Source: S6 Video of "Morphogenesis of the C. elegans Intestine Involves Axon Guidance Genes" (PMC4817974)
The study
The authors trace cell outlines in confocal stacks of living embryos to build 3D models of the developing intestine, a tube of 20 cells all descended from one blastomere, and ask how its cells reach their final positions and which genes are involved.

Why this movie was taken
It is part of the basic description of wild-type development. It is a computer reconstruction, not raw fluorescence, from one uncompressed embryo with membrane reporters (intestinal GFP::CAAX, general mCherry::PH), imaged every 8 min in 0.5 µm optical sections. All three panels show the same primordium from the anterior, dorsal up, with the embryo's right on the viewer's left. Left panel: all cells; middle: int1 cells digitally removed; right: int2 cells removed too. Colours identify cells: each intestinal ring (int) has its own hue, in different shades for R and L cells (int1 yellow, int2 green, int3 purple, int5 red). Labels give ring number and R or L, the side at the 16-cell (E16) stage; D/V mean dorsal/ventral. The caption does not explain the arrows. Printed clock: 265 to 393 min. No scale bar.

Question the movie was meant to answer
How do the shapes, positions and contacts of cells in each ring change over this period, and do rings differ?

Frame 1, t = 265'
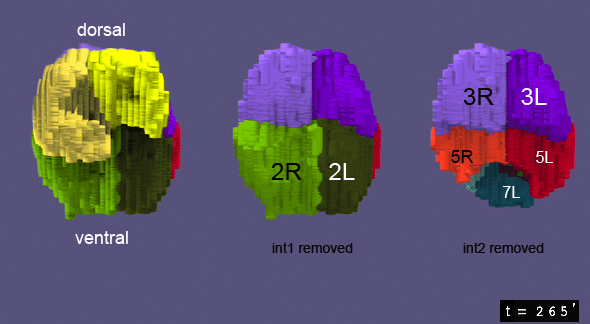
The C. elegans intestine is being assembled from the descendants of a single blastomere, E, into a 20-cell epithelial tube. In the mature tube, successive rings surround one lumen: int1 has four cells and the later rings two each (PMC3764189). From other work, the 16-cell (E16) primordium has ten dorsal and six ventral cells around a midline where the lumen will form (PMC9845746). Its cells polarize with apical surfaces toward that midline, while intercalation merges the tiers into one file of rings. Notch signalling is known to help set left–right differences in packing and a later rotation of anterior rings. This series asks which contacts wild-type cells break and remake to get there, and whether rings behave differently.

The primordium is still two-tiered. The int1 and int3 pairs sit dorsally, with int2 and int5 ventral, so int2 lies largely beneath int1 rather than squarely behind it. A posterior cell also shows ventrally; it is labelled 7L here, but its colour is the one the study's other models give to int8L, so it is probably int8L. R and L partners of int2 and int3 meet along a nearly vertical midline, showing no rotation yet. Int1 appears as only two cells, so its final division probably lies ahead. Symmetry is already imperfect: int1R reaches farther ventrally than int1L, their contact slants, and int5L extends lower than int5R.

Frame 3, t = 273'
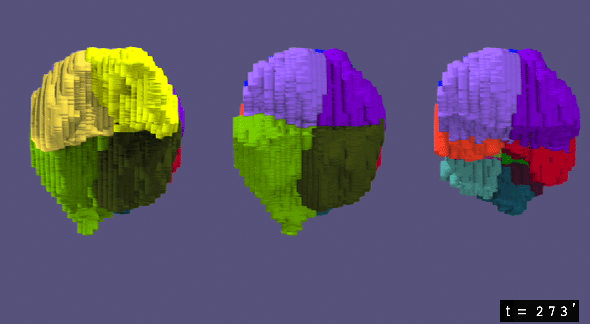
Wild-type cells are changing shape within the two tiers, and the R–L contacts no longer line up from ring to ring. Int2L has broadened toward the embryo's right while int2R has narrowed ventrally into a tapered process, so their boundary has shifted right. The int3 boundary has shifted slightly left, bringing int3R over the medial edge of int2L. Int1L now reaches farther ventrally in the middle, and the int1 boundary keeps its earlier slant. This is unequal packing, not a clear rotation of any ring.

Int2 still lies below int1 and has not visibly intercalated. Int5 has changed more: with int2 removed, the exposed faces of int5R and int5L have both roughly halved, int5R to a narrow band beneath int3, and int7L and int8R are now well exposed behind them. Int5 is probably starting to move dorsally, although int3 spreading ventrally in front of it would also hide it. The int2R process could be a protrusion or a squeezed cell end; shape alone cannot tell. Int1 remains two cells.

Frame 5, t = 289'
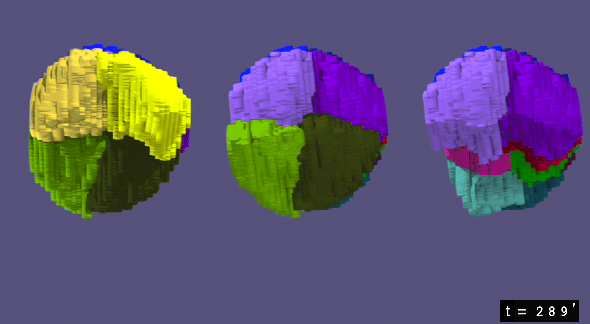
Wild-type int5 is probably leaving the ventral tier. With int2 removed, int5R has vanished behind int3R by 289 min and int5L is only a thin strip under int3L. Int3 spreading ventrally hides part of this, but int5L's exposed lower edge has itself risen and more posterior cells now show beneath it, so int5 is not simply covered. Int2 remains below int3, suggesting that rings intercalate on different schedules.

In front, int1L has pushed ventrally along the embryo's left flank while int1R's lower edge has risen slightly, reversing the asymmetry seen at 265 min. Int3L also slopes down laterally, while int2L's medial corner rises to the int3 R–L junction. This could be early intercalation on the left or the start of a twist; the int1 and int3 midlines are still near vertical, so rotation is not established.

The int2R process had gone by 281 min, and the int2–int3 boundary offset has mostly closed, so both were largely transient. Int1 is still two cells.

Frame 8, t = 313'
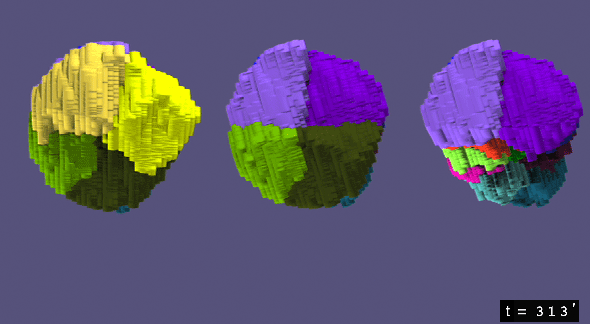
Wild-type int1 and int2 are starting to turn relative to their 289 min arrangement, or at least to repack in a coordinated way. The asymmetry was nearly reset by 297 min, when int1L's flank lobe had flattened and the int2 R–L boundary was vertical, so that lobe was transient. From 305 min int1L pushes ventrally again, farther and over a broader front, while int1R holds ground dorsally past its old boundary. Beneath them int2L spreads under int2R toward the embryo's right as int2R's ventral end withdraws. These shifts share one sense, clockwise from the anterior, which fits an early twist better than independent squeezing.

Int3 follows only weakly: int3R rises and int3L extends ventrally, but their midline stays near vertical. Int2 remains ventral and int1 is still two cells.

As int3R lifts, part of int5, probably int5R, reappears near the midline, so its disappearance by 289 min was at least partly covering and not all dorsal movement.

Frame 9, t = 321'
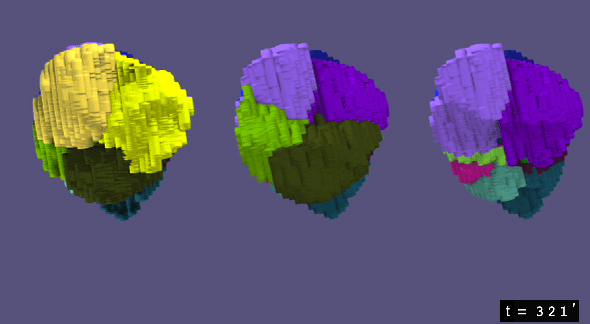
Wild-type int2 has begun moving dorsally on its right side, the first good sign of it leaving the ventral tier. Int2R climbs the embryo's right flank in front of int3R as its ventral end withdraws, while int2L spreads beneath it toward the right. Their contact, which slanted only ventrally at 313 min, is now strongly oblique, at about 40° from vertical. Together these moves continue the clockwise shift and suggest that, for int2R, wrapping and intercalation are coupled; earlier work also describes int2 wrapping clockwise, seen from the anterior, as it intercalates behind int1 (PMC3764189). The ventral part of int3R's anterior face now looks hollowed or tilted where int2R lies against it, so the two cells probably remodel together.

The rings differ. Int1L's ventral tip holds its level and int1R extends ventrally again, so int1 shows no clear further turn and remains two cells. The int3 midline bends only a little, but int3L's dorsal end has dropped away from the dorsal midline, leaving int3R as the dorsal cell there.

Int3R has spread ventrally and covers int5 again, so the lifting of int3R noted at 313 min was transient. A posterior cell, probably int8L, protrudes farther ventrally; int2L's retreat there exposes more of it.

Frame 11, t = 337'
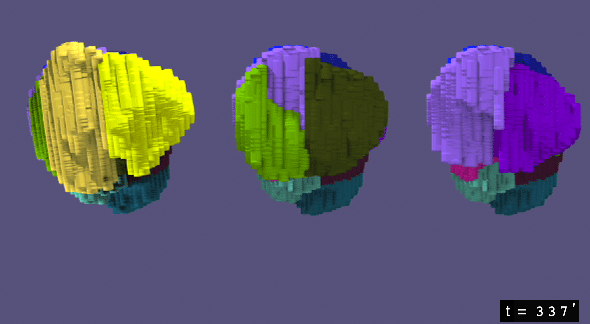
Wild-type int2 is intercalating: it leaves its place beneath int1 and inserts between int1 and int3, so the two tiers are becoming successive rings here. Int2R's early climb paused by 329 min while int2L spread dorsally up the embryo's left flank. By 337 min int2L covers nearly all of int3L, and int2R spans most of the right side. A dorsal medial wedge of int3R is still exposed, so int1R probably keeps some contact with it.

Int2's R–L contact is near vertical again, and int1R has elongated ventrally past int1L, covering much of int2. Both changes undo the earlier clockwise shifts of these two rings, so theirs was more likely transient skew from int2R and int2L intercalating out of step. Int3 differs: its contact leans clockwise by about 20° at 329 min and still by about 10° at 337 min, and int3L's dorsal end stays well below int3R's. A slow turn may therefore have begun in int3 while int1 and int2 repack in front of it.

Below int2L, int7L and int8L are now exposed as int2L leaves the ventral side. Int1 remains two cells.

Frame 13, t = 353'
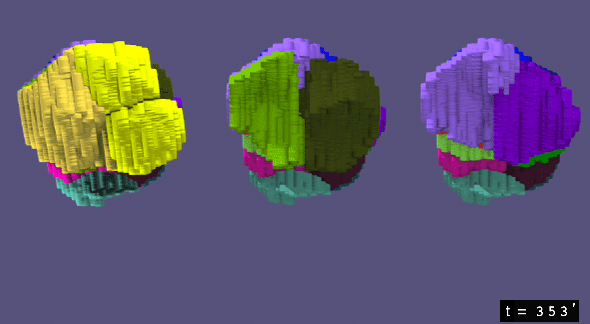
Int1 has started the division that takes it from two cells toward its four-cell ring: by 345 min int1L has become a dorsal and a ventral daughter, while int1R is still one cell at 353 min. The division is therefore asynchronous, and its dorsoventral split stacks the daughters along the left side without lengthening the tube.

After the division, the dorsal int1L daughter spreads over the dorsal midline toward the embryo's right. Int1R loses its dorsal tip and broadens down the right flank, which tilts the int1 R–L contact counterclockwise. The daughters are probably repacking, since this is opposite in sense to int3.

Int2R climbs again and covers most of int3R by 345 min, leaving a narrow dorsal medial strip, so int2's insertion is nearly complete. Int3's contact leans clockwise by nearly 30° at 345 min and still about 20° at 353 min, with int3R's dorsal end across the midline. Int2's leans the other way at 345 min and is near vertical by 353 min, so int3 is turning ahead of int2 and the two do not yet rotate together. At the posterior end, int8L withdraws almost completely behind int7L and int8R by 353 min, probably by moving dorsally or by rounding up.

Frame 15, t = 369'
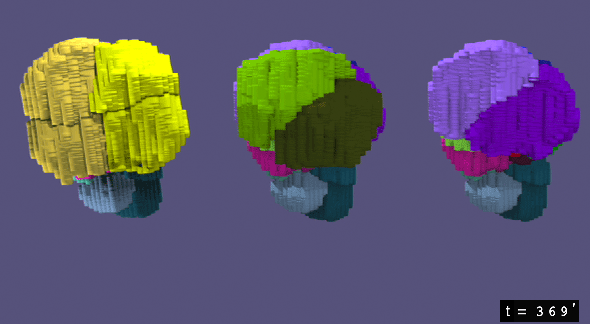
Int2 joins int3 in a coordinated twist. By 361 min both R–L contacts lean clockwise from the anterior, int2's by about 20° and int3's by about 35°, and by 369 min both are oblique at about 50°. The R cells cross the dorsal midline as the L cells leave the dorsal left flank and spread ventrally toward the right. Unlike int2's earlier skews, this turn builds steadily and is shared by two rings; for int3 it extends a lean already present at 353 min. Coupled movement through cell adhesion is plausible, but the models show no forces or molecules.

Int1R divides dorsoventrally by 361 min, giving int1 its four cells. Its R–L contact straightens rather than joining the twist, so its earlier tilt was probably repacking.

The posterior end divides too. By 361 min int8L's place is taken by two stacked cells, int8L and int9L, which project ventrally, and by 369 min a separately coded cell, probably int9R, lies ventral to a strip of int8R. With both int1 and int8 divided on both sides, the primordium should now have its 20 cells, and in each case the left cell divided first.

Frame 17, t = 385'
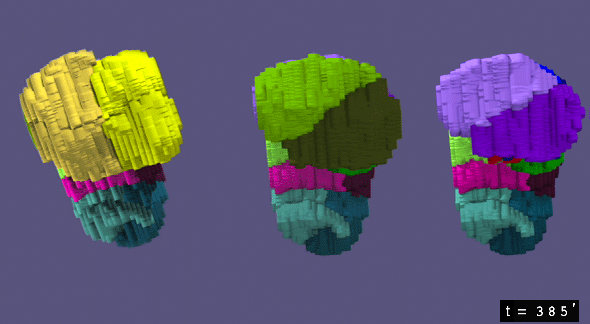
Int2 and int3 finish most of their clockwise twist together. Both contacts flatten to about 60° from vertical by 377 min; at 385 min int3's holds there and int2's is about 10° steeper, too small a difference to separate from a change of tilt or contact shape. The R cells now lie mainly dorsal and the L cells mainly ventral. The rings thus turn nearly in step, which fits coupling between them, though the models cannot show what couples them. Four-celled int1 still does not join: its slant at 385 min is in the opposite sense and matches a tilt of the whole left-hand model.

Behind them, the posterior cells int6 to int9 now show as successive bands ventral to int3, with only a sliver of int5L visible. The column exposed below int3 is about half as long again as at 369 min. This fits the intestine beginning to elongate and fold ventrally, with its posterior rings in single file, although a changed view would also expose them. The study's side views date the start of elongation to about 377 min. Int9R now shares int8R's colour, and no further division is seen.

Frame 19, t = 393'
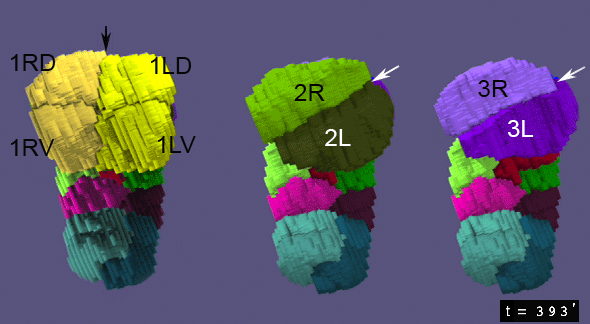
By the end of the series, wild-type int2 and int3 hold their twist in register instead of turning much further. Their R–L contacts are now straight and nearly parallel, about 60° from vertical, much as they were at 377 min. The arrows probably mark the dorsal ends of these contacts: near the midline in int1, but displaced left in int2 and int3.

Int1 stays untwisted as a neat ring of four, and its contact returns to near vertical, supporting model tilt as the cause of its earlier slant. The twist therefore changes neighbours: int2R now lies mostly behind 1RD and 1LD, int2L behind 1RV and 1LV. Its sense matches earlier work, in which int2 wraps clockwise around the lumenal axis as seen from the anterior (PMC3764189). Whether these rings turn further cannot be judged here.

More of int5L and of the int6 and int7 pairs is exposed, with int8 and int9 beyond them, as the posterior column projects about a fifth farther ventrally. This fits continued elongation and ventral folding, though viewing pitch could contribute.

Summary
The E descendants build a tube by exchanging neighbours, with only four divisions. At 265 min the primordium has two tiers: int1 and int3 dorsal, int2, int5 and the most posterior cells ventral. From 273 to 329 min the cells skew left and right unequally, and most of these asymmetries reverse. Int5R is lost from view behind int3 by 281 min and int5L nearly so by 289 min, partly by covering, but the study's side views confirm that int5 moves into the dorsal file. Int2 intercalates between int1 and int3, beginning on the right at 321 min; int2L covers int3L by 337 min and int2R most of int3R by 345 min. Int1 becomes four cells through dorsoventral divisions, left by 345 min and right by 361 min; int8 divides to give int9, left by 361 min and right by 369 min, completing 20 cells. Int3's contact leans clockwise, seen from the anterior, from about 329 min; int2 joins at 361 min, and both reach about 60° by 377 min and hold it to 393 min, while int1 stays upright. From 377 to 393 min the posterior rings project ventrally as the primordium elongates and folds. Cell adhesion, apical polarity and Notch signalling are implicated by other work, but these models show only geometry.

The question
The movie answers this clearly for int1–int3 and partly for posterior rings. Int1 stays anterior, becomes a four-cell ring and ends with a near-vertical R–L contact (337, 369 and 393 min). Int2 changes most: it leaves its place beneath int1, inserts between int1 and int3, then twists (289, 337, 369 and 393 min). Int3 stays behind int1's original position, spreads ventrally, starts to turn slowly while int2 inserts, then twists with it. Int2R and int2L therefore end mainly behind dorsal and ventral int1 cells, respectively. Int4 and int5 are mostly hidden behind int3; the cells exposed below int3 at 393 min are int5L and the int6 to int9 pairs, in a single file. One embryo cannot show variability.

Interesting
1. The left cell divides first at both ends: int1L 8–24 min before int1R, and int8L up to 16 min before int8R. This could reflect left–right differences in the cell cycle, perhaps downstream of Notch, or chance. The order is clear here, its generality unknown; in a companion movie of membrane fluorescence int1R has already divided by 337 min, so timing may vary. Faster imaging of nuclei in many wild-type and Notch-mutant embryos would test it.

2. Cell shapes skew and recover repeatedly in int1 and int2 before the lasting twist (289–353 min). They may be testing contacts: in the companion movie int2R sends a narrow lateral protrusion dorsally between int1R and int3R from 289 min, ahead of its cell body. Int2's sides may also simply intercalate out of step. I am moderately sure of the reversals, since outline tracing and model tilt add error. Repeated tracing and live myosin or actin imaging would help.

3. Int3 starts to lean while int2 is still inserting (329–353 min), and then the two turn together (361–377 min) beside an untwisted int1. This suggests int2–int3 coupling and slippage at int1–int2, with the turn perhaps starting behind int2. I am fairly sure of the geometry, but the coupling is a guess. Ablating int2 or int3, or perturbing adhesion in one ring, would test whether the other still twists.

